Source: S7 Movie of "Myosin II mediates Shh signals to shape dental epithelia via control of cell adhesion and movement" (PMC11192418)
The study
The authors use the developing mouse incisor to ask what non-muscle myosin II does in the dental epithelium as it invaginates into the underlying mesenchyme, and which upstream signals act on it. They combine conditional knockouts, explant culture with drugs, and live imaging.

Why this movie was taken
It is the mutant counterpart of a control movie. It shows a cultured sagittal mandible slice with an E13.0 incisor bud from a K14CreER;R26mT/mG;Myh9/10 f/f embryo, in which tamoxifen-induced CreER deletes myosin IIA and IIB in the epithelium. Membranes are green (mGFP) where CreER has acted and red (tdTomato) where it has not. Coloured dots, later with track lines, mark followed cells: green, anterior cells; pink, laterally located cells; cyan, more medially located cells; orange, posterior basal cells; yellow, adjacent suprabasal cells. Single panel, two-photon; stacks (3 µm steps) were taken every 5 min; the printed clock runs from 00:00 to 05:40 (h:min). Scale bar 20 µm.

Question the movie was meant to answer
How do the tracked epithelial cells move relative to the bud midline and to their neighbours when myosin IIA and IIB are deleted, and how does the bud's shape change?

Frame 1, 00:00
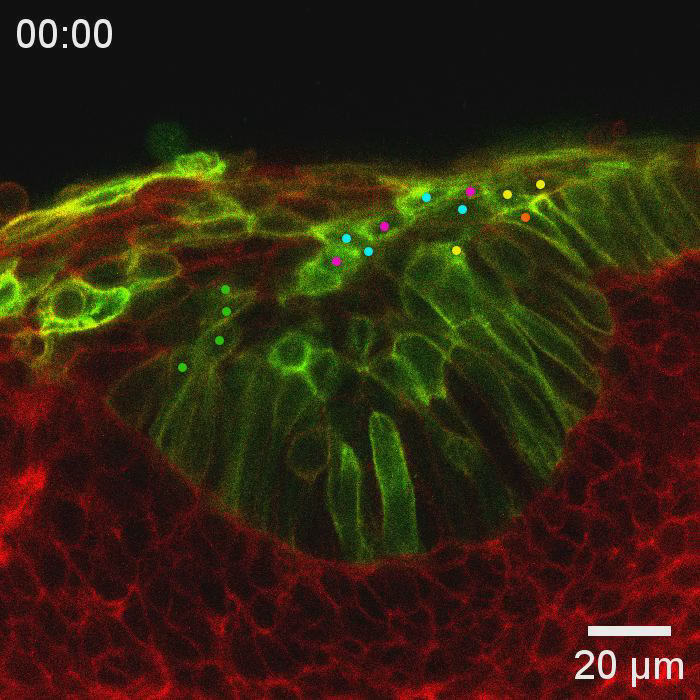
The incisor bud is an ectodermal epithelium bulging into jaw mesenchyme. Its tall basal cells fan out from the bud's interior to a smooth basal boundary, while rounder suprabasal cells fill the core and flatter cells cover the mouth of the bud. The surrounding mesenchyme keeps membrane tdTomato because K14CreER acts only in epithelium.

In molar placodes, suprabasal cells intercalate toward the midline and pull on the flanking basal cells, contracting the tissue above the bud and helping it bend inward. Non-muscle myosin II, pulling on actin at cell junctions and cortex, is a likely force source for such movements. Deleting IIA and IIB tests whether cells can still converge, exchange neighbours and leave the basal layer.

At the start the mutant bud is already deep, about 120 µm across, with elongated basal cells, so its earlier shaping did not wholly fail, perhaps because myosin was lost late or some remains. mGFP marks most of the bud, but several superficial cells, mainly anterior, still show tdTomato, so recombination is mosaic; the reporter also cannot prove that myosin protein is gone. The tracked lateral and medial cells lie interspersed across the bud's mouth, between the anterior group and the posterior basal and suprabasal cells. A single frame cannot yet show movement.

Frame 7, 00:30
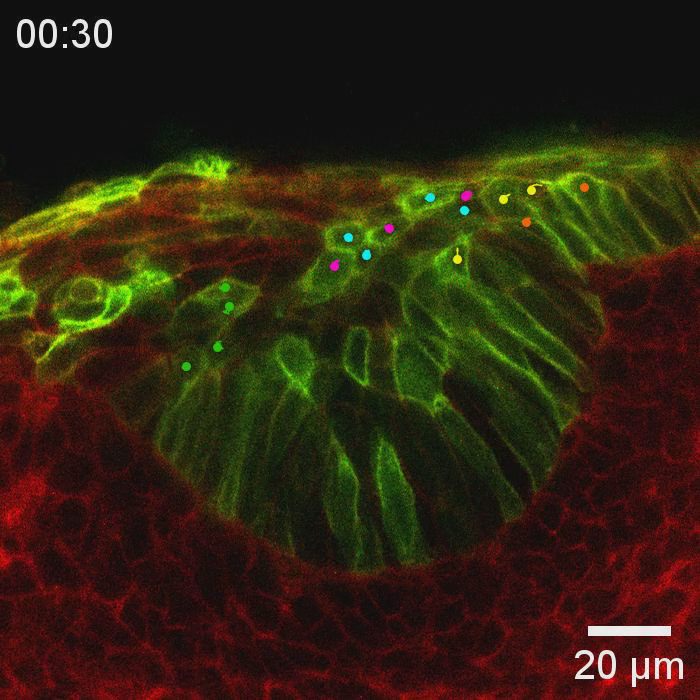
Without epithelial myosin IIA and IIB, the bud shows almost no convergence in this first half hour. The lateral and medial cells across its mouth each shift by only about 1 µm, in mixed directions. They keep their order, and the outermost lateral cells stay about 36 µm apart, so no neighbour exchange or narrowing is visible. The anterior cells also hold their stacked arrangement, moving by less than 2 µm.

The clearest motion is posterior: the rearmost tracked suprabasal cell moves about 2.5 µm toward the bud midline, while another, deeper in the bud, sinks about 2 µm. The tracked basal cell between them barely moves, so these suprabasal cells may still crawl or be passively carried without drawing their basal neighbour along. A second basal cell, farther posterior, is tracked only from now.

Basal cells remain tall and reach the mesenchyme. The bud's shape is essentially unchanged; altered cell outlines and a slightly lower base at 00:30 could reflect a focal shift. Half an hour is too short to call convergence lost.

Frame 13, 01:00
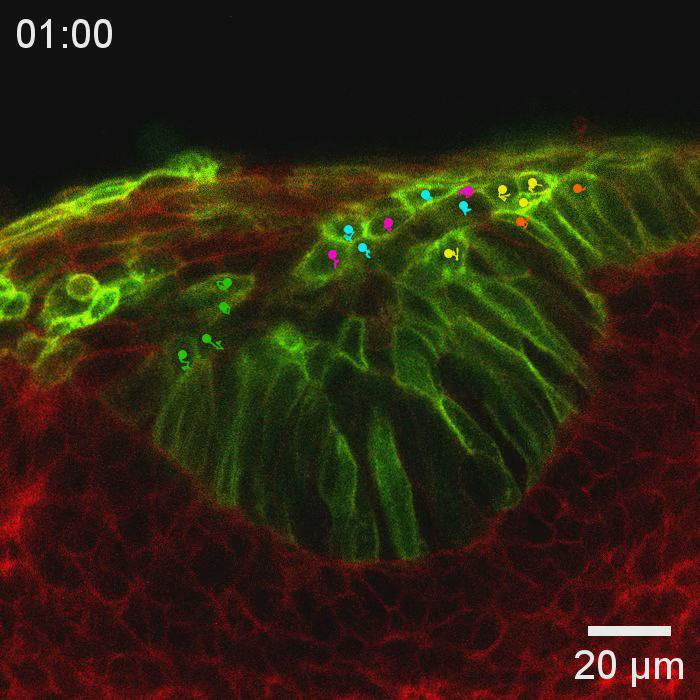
Deletion of epithelial myosin IIA and IIB still leaves the bud without convergence across its mouth. The outermost tracked lateral cells keep the same spacing, about 36 µm, and the lateral and medial cells between them keep their order. Most of these cells rise 1–2.5 µm toward the oral surface, but the bud's base rises by a similar amount, so tissue drift or refocusing probably explains much of this rather than active migration.

Relative movement appears at the flanks. One anterior cell moves nearly 3 µm away from the midline. The two posterior basal cells move about 1.5 µm toward it, and the deeper suprabasal cell about 2 µm, reversing its earlier sinking. The other two originally tracked suprabasal cells gain almost nothing in that direction. Cells therefore remain motile without a shared inward direction, consistent with weakened force transmission between neighbours. The basal cells stay tall, and the rounded core cell's fading outline probably means it left the focal plane.

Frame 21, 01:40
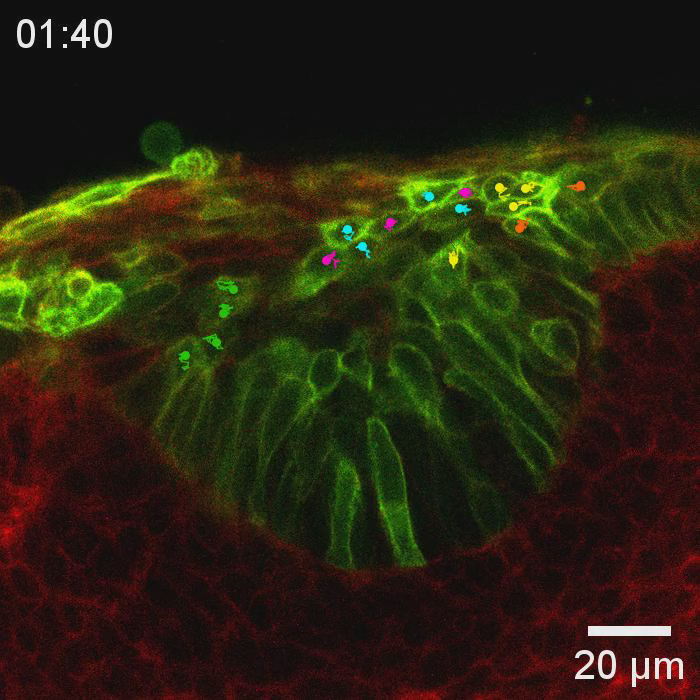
Without epithelial myosin IIA and IIB, cells keep jostling but still do not converge. The outermost tracked lateral cells remain about 36–37 µm apart, and the lateral and medial cells between them keep their order.

Two posterior suprabasal cells end about 1.5 and 2.5 µm nearer the midline, as many outlines change together near the end, so refocusing may contribute. The rearmost tracked basal cell instead ends about 1 µm farther away and the other barely shifts, consistent with poor pulling between layers. The deeper suprabasal cell drops back outward, and the anterior cell that had moved away returns about 2 µm. Such reversals suggest motility or passive jostling without sustained direction.

In the posterior epithelium, a large oval cell outline, about 16 µm long, stands out at 01:35, and two rounded outlines lie along its long axis at 01:40. Control incisor epithelium often divides along the cell's long axis in this way, so this may be a division. However, no furrow is visible, and a small rounded outline already lay just basal to the oval cell at 01:25–01:30, so two neighbours shifting through the focal plane could look the same. The bud stays broad and deep; its base reads about 2–3 µm lower, too little to establish growth.

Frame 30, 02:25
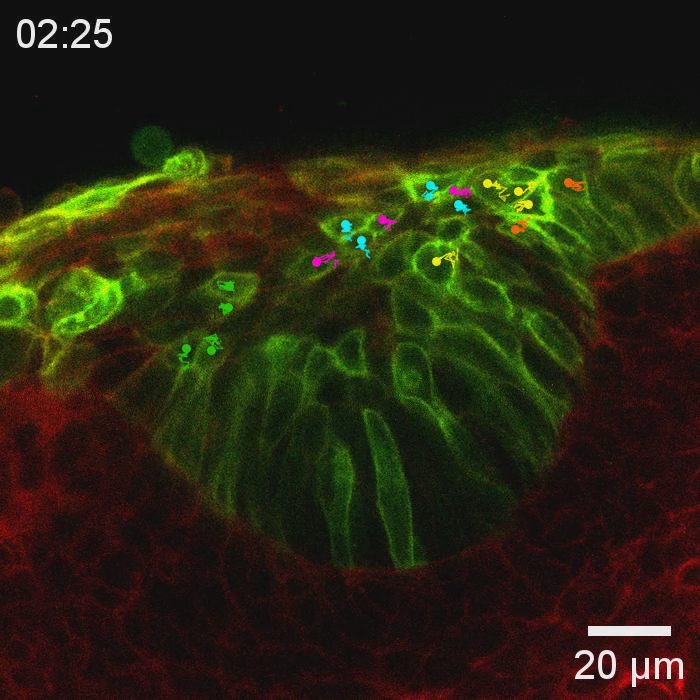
Without myosin IIA and IIB, tracked cells still move, but the movement does not close the bud's mouth. All three lateral cells shift about 2–2.5 µm anteriorly. This takes the posterior one toward the midline and the anterior one away from it, leaving them about 37 µm apart. Nearby medial cells barely follow along the jaw, so the posterior lateral cell is now about level with the medial cell beneath it. Superficial landmarks also shift about 2 µm anteriorly while the mesenchyme does not, so a superficial sheet probably slides over deeper cells, rather than the whole slice drifting.

The deeper suprabasal cell makes the clearest advance, about 4 µm toward the midline. A rounded outline about 10 µm wide surrounds its track from 02:10, suggesting rounding, possibly before mitosis, though refocusing could also reveal it. Of the other suprabasal cells, two move inward 2–3 µm and one moves outward about 3.5 µm. The basal cells gain only about 1–3 µm, so inward motion remains poorly coordinated.

The two rounded posterior outlines from 01:40 can be followed, and the basal one lengthens until it reaches the mesenchyme. They behave like daughters of a long-axis division, although the split itself was not resolved. Bud depth and width hold steady.

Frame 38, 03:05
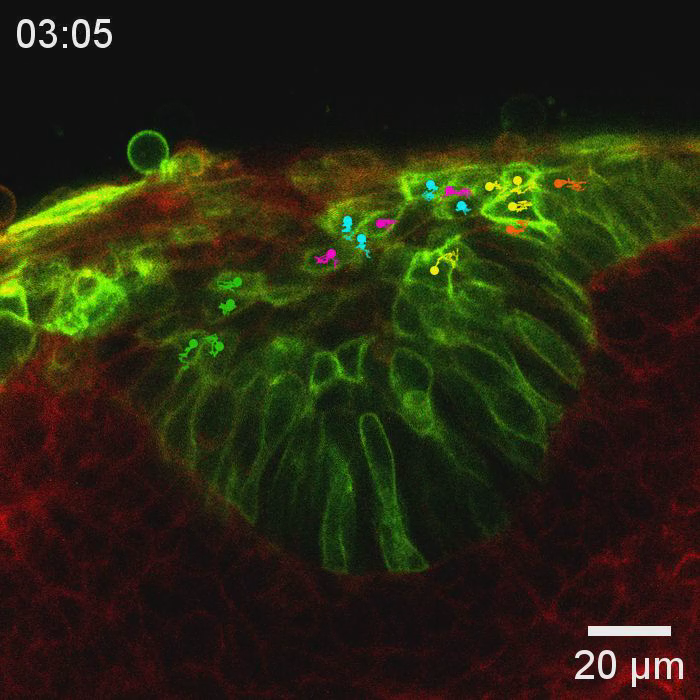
For the first time, cells on both sides of the mutant bud shift inward together, so loss of myosin IIA and IIB has not abolished inward movement. The anterior lateral cell returns about 4 µm toward the midline, partly in the last five minutes, cutting the outer lateral spacing from 37 to about 32 µm. Anterior cells follow by roughly 1–2 µm. Medial cells hardly move, and around 02:45 the posterior lateral cell slides past the medial cell just beneath it, ending about 3 µm nearer the midline along the jaw, or about 1 µm along the sloping mouth. This is the first change of order among the tracked cells, a small, local exchange beside otherwise closer packing. Because many outlines change late, refocusing may contribute.

Posteriorly, one suprabasal cell moves inward about 3.5 µm and the two basal cells 1–2.5 µm, so some coupling probably remains, perhaps through residual myosin. Other suprabasal cells diverge, and the deepest sinks about 2 µm. Its rounded outline becomes irregular without dividing, weakening the mitosis reading.

A 6 µm membrane ring appears inside a core cell by 02:40; it may be an engulfed fragment or an overlapping neighbour. The bud stays broad and deep.

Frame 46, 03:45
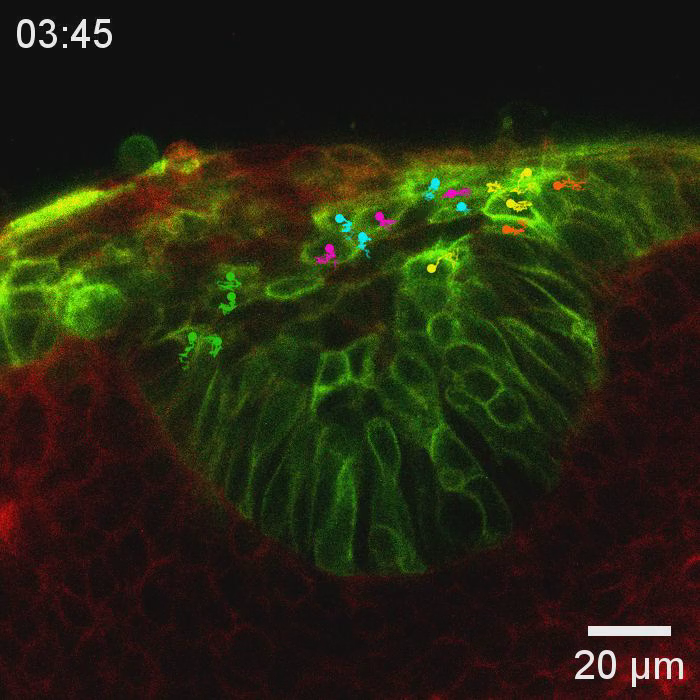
The inward shift of the lateral cells stalls but does not reverse: without myosin IIA and IIB, the outer pair stays about 32 µm apart and gains no lasting further convergence. The posterior lateral cell keeps its small lead over the medial cell beneath it, but no other cells exchange places, and the most anterior medial cell moves about 2 µm away from the midline. The anterior cells mostly rise 1–2 µm toward the surface instead of continuing inward.

Posteriorly, the layers remain poorly coordinated. One suprabasal cell moves about 3 µm outward and upward, while the deeper basal cell gains only about 1 µm inward and the other basal cell is still.

Two rounded cells sharing a membrane appear in the posterior epithelium at 03:45. They may be new daughters, but no furrow was seen and a late focal shift could have revealed them. Anteriorly, a bright, vesicle-filled cell or cluster now looks smoother and rounder; it is probably dying or clearing debris, though this too is plane-dependent. The bud stays broad and deep.

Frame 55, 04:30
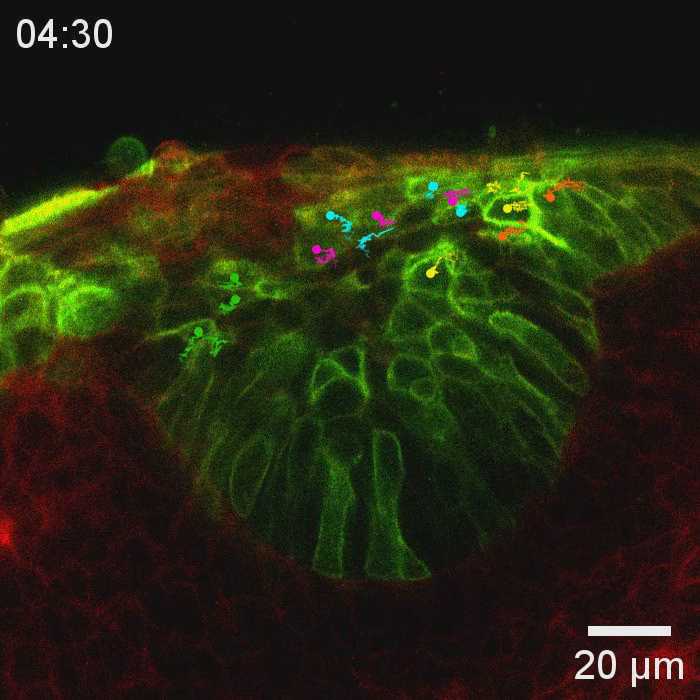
Part of the earlier inward packing is lost, so without myosin IIA and IIB the cells do not hold their gain. The anterior lateral cell slips about 3 µm away from the midline, mostly in the last 15 minutes, and the outer lateral spacing widens from 32 to about 35 µm. The neighbouring medial cell drifts outward about 2 µm.

One medial cell near the centre does the opposite. From about 04:00 it moves posteriorly, is level with the middle lateral cell by 04:20, some 4 µm on, and lies past it at 04:25; its marker is gone at 04:30. This second change of order confirms that occasional local rearrangement remains possible, but it does not narrow the mouth.

The two basal cells shift 1–2 µm inward and 1.5–2.5 µm deeper, while the two suprabasal cells still marked sink only about 1 µm, again poorly matched. Of the paired rounded cells, the upper one is lost by about 04:00, while the lower one lengthens to the basal boundary by 04:05–04:20. That would fit a daughter rejoining the basal layer, but without a resolved furrow division stays unproven. The bud remains broad and deep.

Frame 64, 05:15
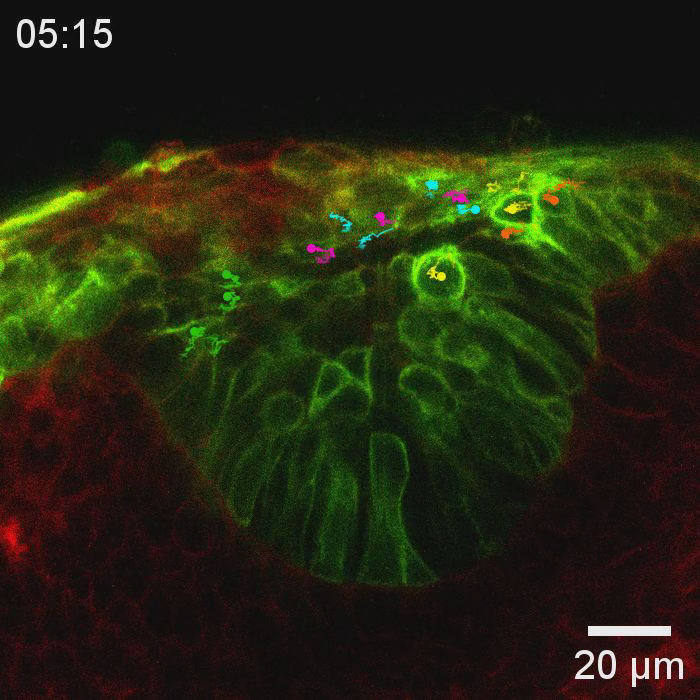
Without myosin IIA and IIB, the bud's mouth now spreads instead of converging. Cells on its two sides move apart, which simple drift cannot explain: the anterior lateral cell slips about 1 µm forward and the posterior one about 2 µm backward, mostly after 04:50. Outer lateral spacing reaches about 38 µm, so the earlier packing is fully lost. The posterior medial cell also moves about 3.5 µm away from the midline, mainly around 05:00, widening the gap to the lateral cell that had passed it. Two upper anterior cells retreat about 2 µm and a lower one about 1 µm. Neighbours can therefore still slide relative to one another, but probably lack the tension to pull inward and hold the gain.

The deeper suprabasal cell reverses by about 2.5 µm while becoming nearly circular, about 12 µm across, from 04:50 onward. It is probably rounding for mitosis, perhaps using residual myosin, although refocusing or dying remains possible; no furrow appears.

The posterior basal cells shift only about 1 µm outward. The bud stays broad and deep, its base about 1.5 µm lower, too little to establish growth.

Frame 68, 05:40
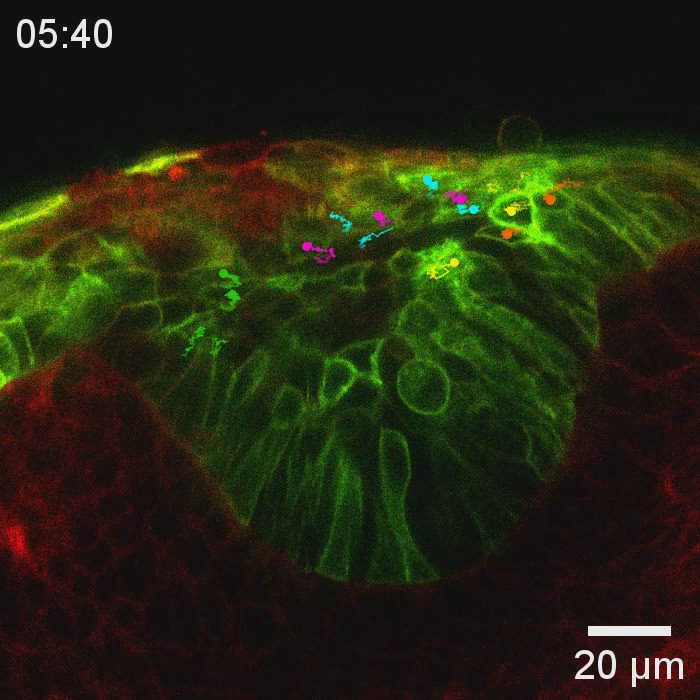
By the end, loss of myosin IIA and IIB leaves an epithelium whose cells still move but do not narrow the bud's mouth. The anterior lateral cell slips another 1 µm outward while the posterior one stays put, so the outer pair ends about 39 µm apart, against 36 µm at the start. One posterior basal cell gains about 1 µm inward and the other is still.

The deeper suprabasal cell moves most, about 4.5 µm outward and toward the surface. Its circular outline breaks up by 05:20 and ends as crowded bright membrane, with no furrow or daughter pair; it may have divided, died or left the plane, as neighbouring outlines also change. A large rounded cell, about 13 µm wide, is seen near the posterior basal boundary at 05:25–05:30. The core cell that has carried an inner membrane ring still holds it at 05:30, and a circular outline about 12 µm wide takes its place at 05:40. Either could be rounding for mitosis, or simply revealed by refocusing.

The bud stays broad and deep. In the matching control movie, posterior basal cells travel about 40 µm toward the midline and the bud's neck narrows. These mutant cells probably lack the contractile tension to turn transient inward steps into lasting convergence, though one bud of each genotype cannot prove the cause.

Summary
The incisor bud is an epithelium in which tall basal cells surround rounder suprabasal cells and flatter cells cover the mouth. In molar placodes, suprabasal cells intercalate and draw flanking cells inward, and blocking actomyosin removes this tension (PMC4784948). Here, with IIA and IIB deleted in the epithelium, cells remain motile but do not close the mouth. The outer lateral cells stay about 34–39 µm apart until 02:35, pack to 32 µm by 03:05, then slip back to 38–39 µm by 05:15–05:40. One lateral cell slides past a deeper medial neighbour around 02:45, and a medial cell passes another lateral cell around 04:20–04:25; neither exchange gives lasting narrowing.

Some inward movement survives. The two posterior basal cells end about 4 and 8 µm nearer the midline, despite reversals, and the lowest anterior cell ends about 4 µm nearer it while rising about 9 µm. The bud's base ends about 5 µm lower and the oral surface above it about 4 µm higher, and the anterior flank looks slightly steeper, so shape is not entirely static. The mesenchyme beneath moves down by a similar 3–4 µm, so it may be pushed, or the slice may have settled or gone through a focal change. Residual myosin, or forces from mesenchyme or proliferation, could sustain this.

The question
The movie answers partly. Lateral cells fail to keep an inward gain (00:00, 03:05, 04:30, 05:40), and tracked cells show only two small changes of order. The upper anterior cells shift inward only briefly, whereas the lowest one gains ground. Posterior basal cells end nearer the midline, while the deeper suprabasal cell makes almost no net inward progress and another, followed from 00:40, gains about 4 µm, so the layers move unequally. The bud remains broad, with modest deepening that one optical plane cannot establish as growth.

In the control movie, posterior basal cells travel about 40 µm over the same time and the bud's neck narrows by roughly 25–30 µm on its posterior side. The mutant basal cells cover at most about a fifth of that distance and the posterior neck does not move inward. The contrast fits a need for myosin II in convergence. Lost tracks, focal shifts, mosaic recombination and one bud per genotype limit it, and protein staining would be needed to show that myosin is gone.

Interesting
Suprabasal, core and posterior cells become circular, about 12–13 µm across (04:50–05:15, 05:25–05:30 and 05:40). Posterior pairs of rounded outlines also appear at 01:40 and 03:45, and the basal member of each then lengthens to the mesenchyme, as daughters rejoining the basal layer would. No furrow is resolved. Divisions probably continue, perhaps with altered cytokinesis; confidence is low to moderate. A live chromatin marker plus phospho-histone H3, cleaved caspase-3 and binucleation counts would test this.

A core cell carries a 6 µm membrane ring from 02:40 to 05:30. Such persistence favours an engulfed fragment or cell over a passing overlap. Confidence is low to moderate; 3D stacks with a dead-cell or lysosome marker would separate these.

A central basal cell appears to widen where it meets the mesenchyme, from about 9 µm at 00:00 to about 15 µm at 04:30 and 17 µm or more by the end. Loss of basal cortical tension, or a nucleus moving basally, could make it wedge-shaped; basal wedging was ruled out in normal molar placodes (PMC4784948). A membrane line inside the foot from 04:30 suggests instead that two cells overlap. Confidence is low; sparse labelling with 3D segmentation, and laser cuts of basal cortex, would test it.

An anterior vesicle-filled cluster (01:40–03:05) becomes smoother by 03:45, and membrane-bound spheres sit on the oral surface for much of the movie. These suggest death, extrusion or debris clearance, from mutation or culture. Confidence is moderate for cell damage and low for its cause; compare death markers and extrusion rates in control slices and uncultured mutants.

